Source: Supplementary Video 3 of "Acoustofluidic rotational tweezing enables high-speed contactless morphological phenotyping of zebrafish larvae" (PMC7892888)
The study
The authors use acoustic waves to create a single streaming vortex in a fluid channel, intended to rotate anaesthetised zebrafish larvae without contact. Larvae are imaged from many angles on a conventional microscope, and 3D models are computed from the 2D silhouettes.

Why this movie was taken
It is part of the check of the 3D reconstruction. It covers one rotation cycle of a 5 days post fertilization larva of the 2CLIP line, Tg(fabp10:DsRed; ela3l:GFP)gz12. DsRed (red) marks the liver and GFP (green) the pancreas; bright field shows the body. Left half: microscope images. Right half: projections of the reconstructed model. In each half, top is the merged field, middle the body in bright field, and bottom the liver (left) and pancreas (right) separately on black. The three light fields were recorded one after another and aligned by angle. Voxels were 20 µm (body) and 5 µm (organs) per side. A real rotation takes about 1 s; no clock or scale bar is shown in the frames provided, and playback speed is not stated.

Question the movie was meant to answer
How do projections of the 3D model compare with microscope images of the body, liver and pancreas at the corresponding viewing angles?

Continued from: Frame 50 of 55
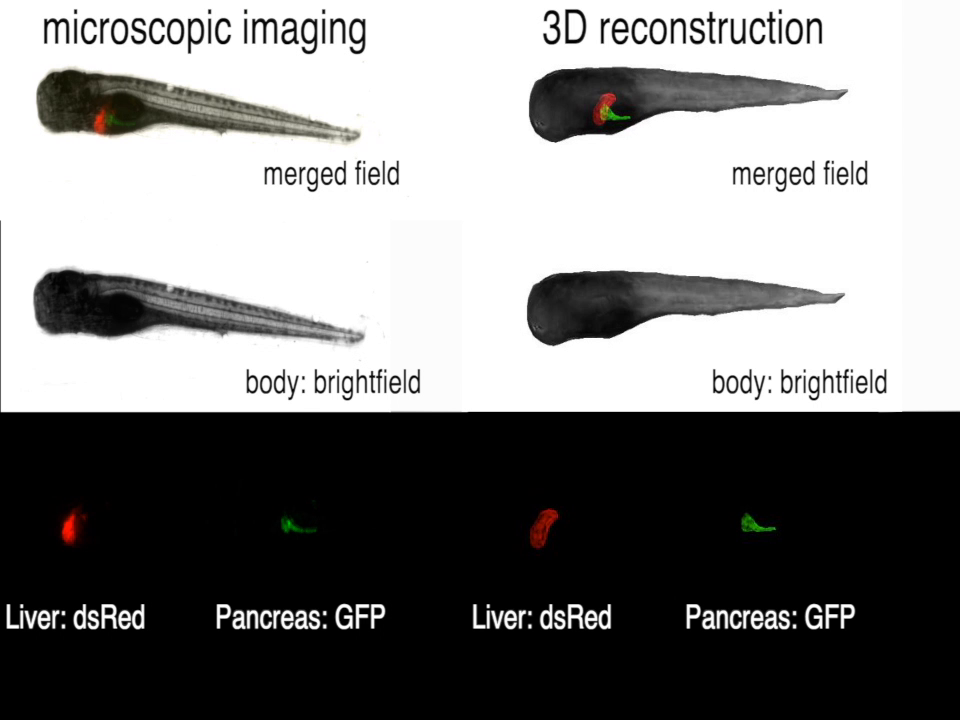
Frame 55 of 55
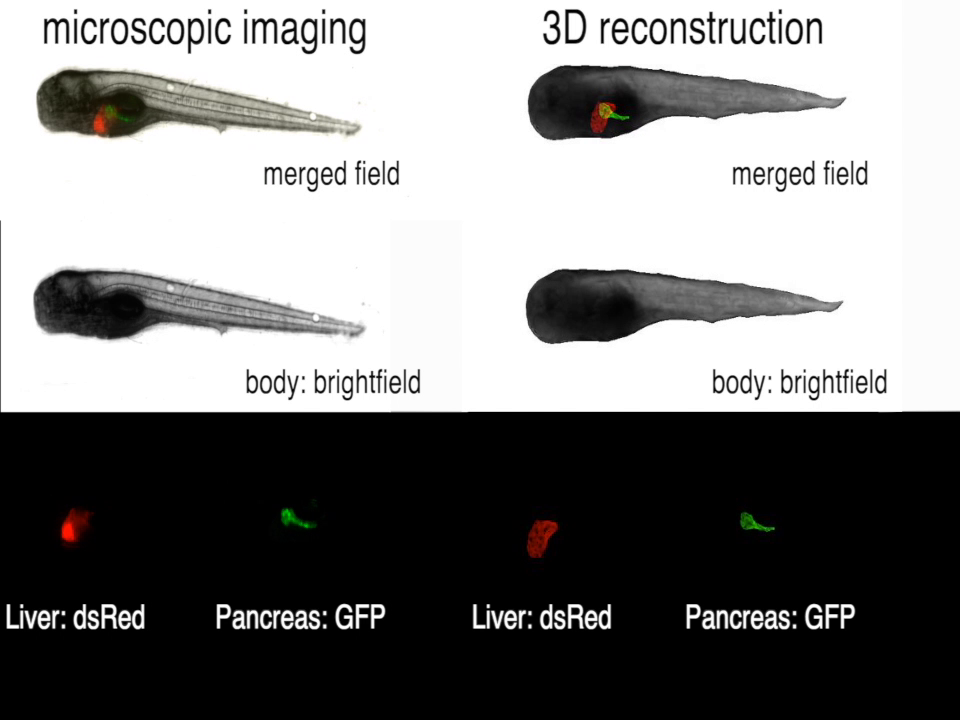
The larva completes its roll, returning to the opening side-on pose and passing slightly beyond it. The dorsal pigment row slims to a line along the back edge, the trunk muscle clears, and the probable vent projects fully from the ventral contour. These changes come in two ordinary steps, with held images between them.

GFP stays continuous as the pancreatic head lifts dorsally and the tail slants away from it, while DsRed keeps a bright ventral core and regains a dimmer dorsal, tailward extension. Both totals come back to within a few percent of their opening values. This reversibility across the cycle argues that the earlier losses came from tissue in the light path or from focus, not from changes in either gland, and it leaves little room for bleaching.

The model reproduces the vent bump, the slanting pancreas and the overlap of its head with the dorsal liver, but it ends about one step short of its own starting view. Its liver covers almost the same area as the whole DsRed patch, several times that of the bright core, so comparing it with the core alone would overstate the model's excess, although blur may enlarge the dim part. Internal anatomy remains missing.

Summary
The larva is a passively rolling body. Streaming probably turns it, while hepatocytes (fabp10:DsRed) and exocrine acinar cells (ela3l:GFP) keep their reporters throughout. No clock is shown, so I give frame numbers; a real rotation takes about one second. The cycle is built from 23 microscope images and 24 model views, each held for two or three frames, so apparent jumps and pauses are not motion of the fish.

It starts side-on (frame 1), reaches a back-to-belly view at frames 13–16, lies on its opposite flank around frames 25–30 (closest to side-on near 28), passes a second back-to-belly view at about frames 42–44 and returns slightly past its starting pose by frame 55. The notochord and trunk muscle are clear side-on but vanish in back-to-belly views, where pigment and muscle stack up and paired eyes and pectoral fins emerge.

The liver and pancreas overlap side-on and separate across the midline in the other views. GFP falls to less than half by frame 21, revives near frame 25, almost disappears at frames 33–44 and is fully back by frame 55. DsRed is strongest near frames 1, 28 and 52 and falls to about a third at frame 40. Full recovery of both points to tissue in the light path or focus, not gene expression or bleaching.

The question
The movie answers this largely for arrangement and only partly for shape. The model reproduces the body's orientation, belly bulge and vent-like bump (frames 1, 30 and 55), and it swaps the two glands across the midline as observed (frames 16 and 40). The liver-to-pancreas offset along the back-to-belly direction of the image correlates at about 0.94 between microscope and model. The pancreas fits best when GFP is clear (frames 1, 50 and 55). The model liver matches the whole DsRed patch in area at frames 25–30 and 49–55, but is up to about 1.7 times larger at frames 11–16, where much of the DsRed is dim. The model omits the notochord, separate eyes and thin fins.

Where GFP nearly disappears (frames 33–44), the model's whole pancreas cannot be checked. The same images probably helped build the model, so this is not an independent test.

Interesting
1. The glands' brightness suggests a mirrored image. GFP is clearest at frames 1 and 55, DsRed is strong with GFP diffuse or fading at frames 25–30, and both are dimmest near frames 40–42. In larvae of this age the large liver lobe is on the left and the pancreas on the right, behind the right lobe (PMC2564926). A mirrored image makes these the right flank, left flank and back, with frame 16 a belly view, and explains all of them; unmirrored, the flanks and the dim view are the wrong way round. A left-right reversed larva would look similar. Confidence is moderate for mirroring and low for reversal. Image an asymmetric target, then check heart looping.

2. GFP arches around the dark oval at frame 25 and breaks up by frame 30. An inflated swim bladder may refract or block light from the pancreatic tail. Confidence is moderate. Compare larvae with and without inflated bladders, using light-sheet imaging.

3. The model seems to run slightly behind the larva. Its glands change order later, their offset fits best when the model is taken one view later (correlation about 0.96), and at frame 55 the larva has passed its starting pose while the model is one view short. The larva may have turned slightly more per image than the model assumes. Glow from only the near part of each gland could also shift the offset, but not the body's overshoot. DsRed at frame 52 nearly matches frame 1, and frame 55 resembles frame 4, so the different liver pattern at the end needs only a small angle difference. Confidence is moderate. Re-match angles using body landmarks and recompute.

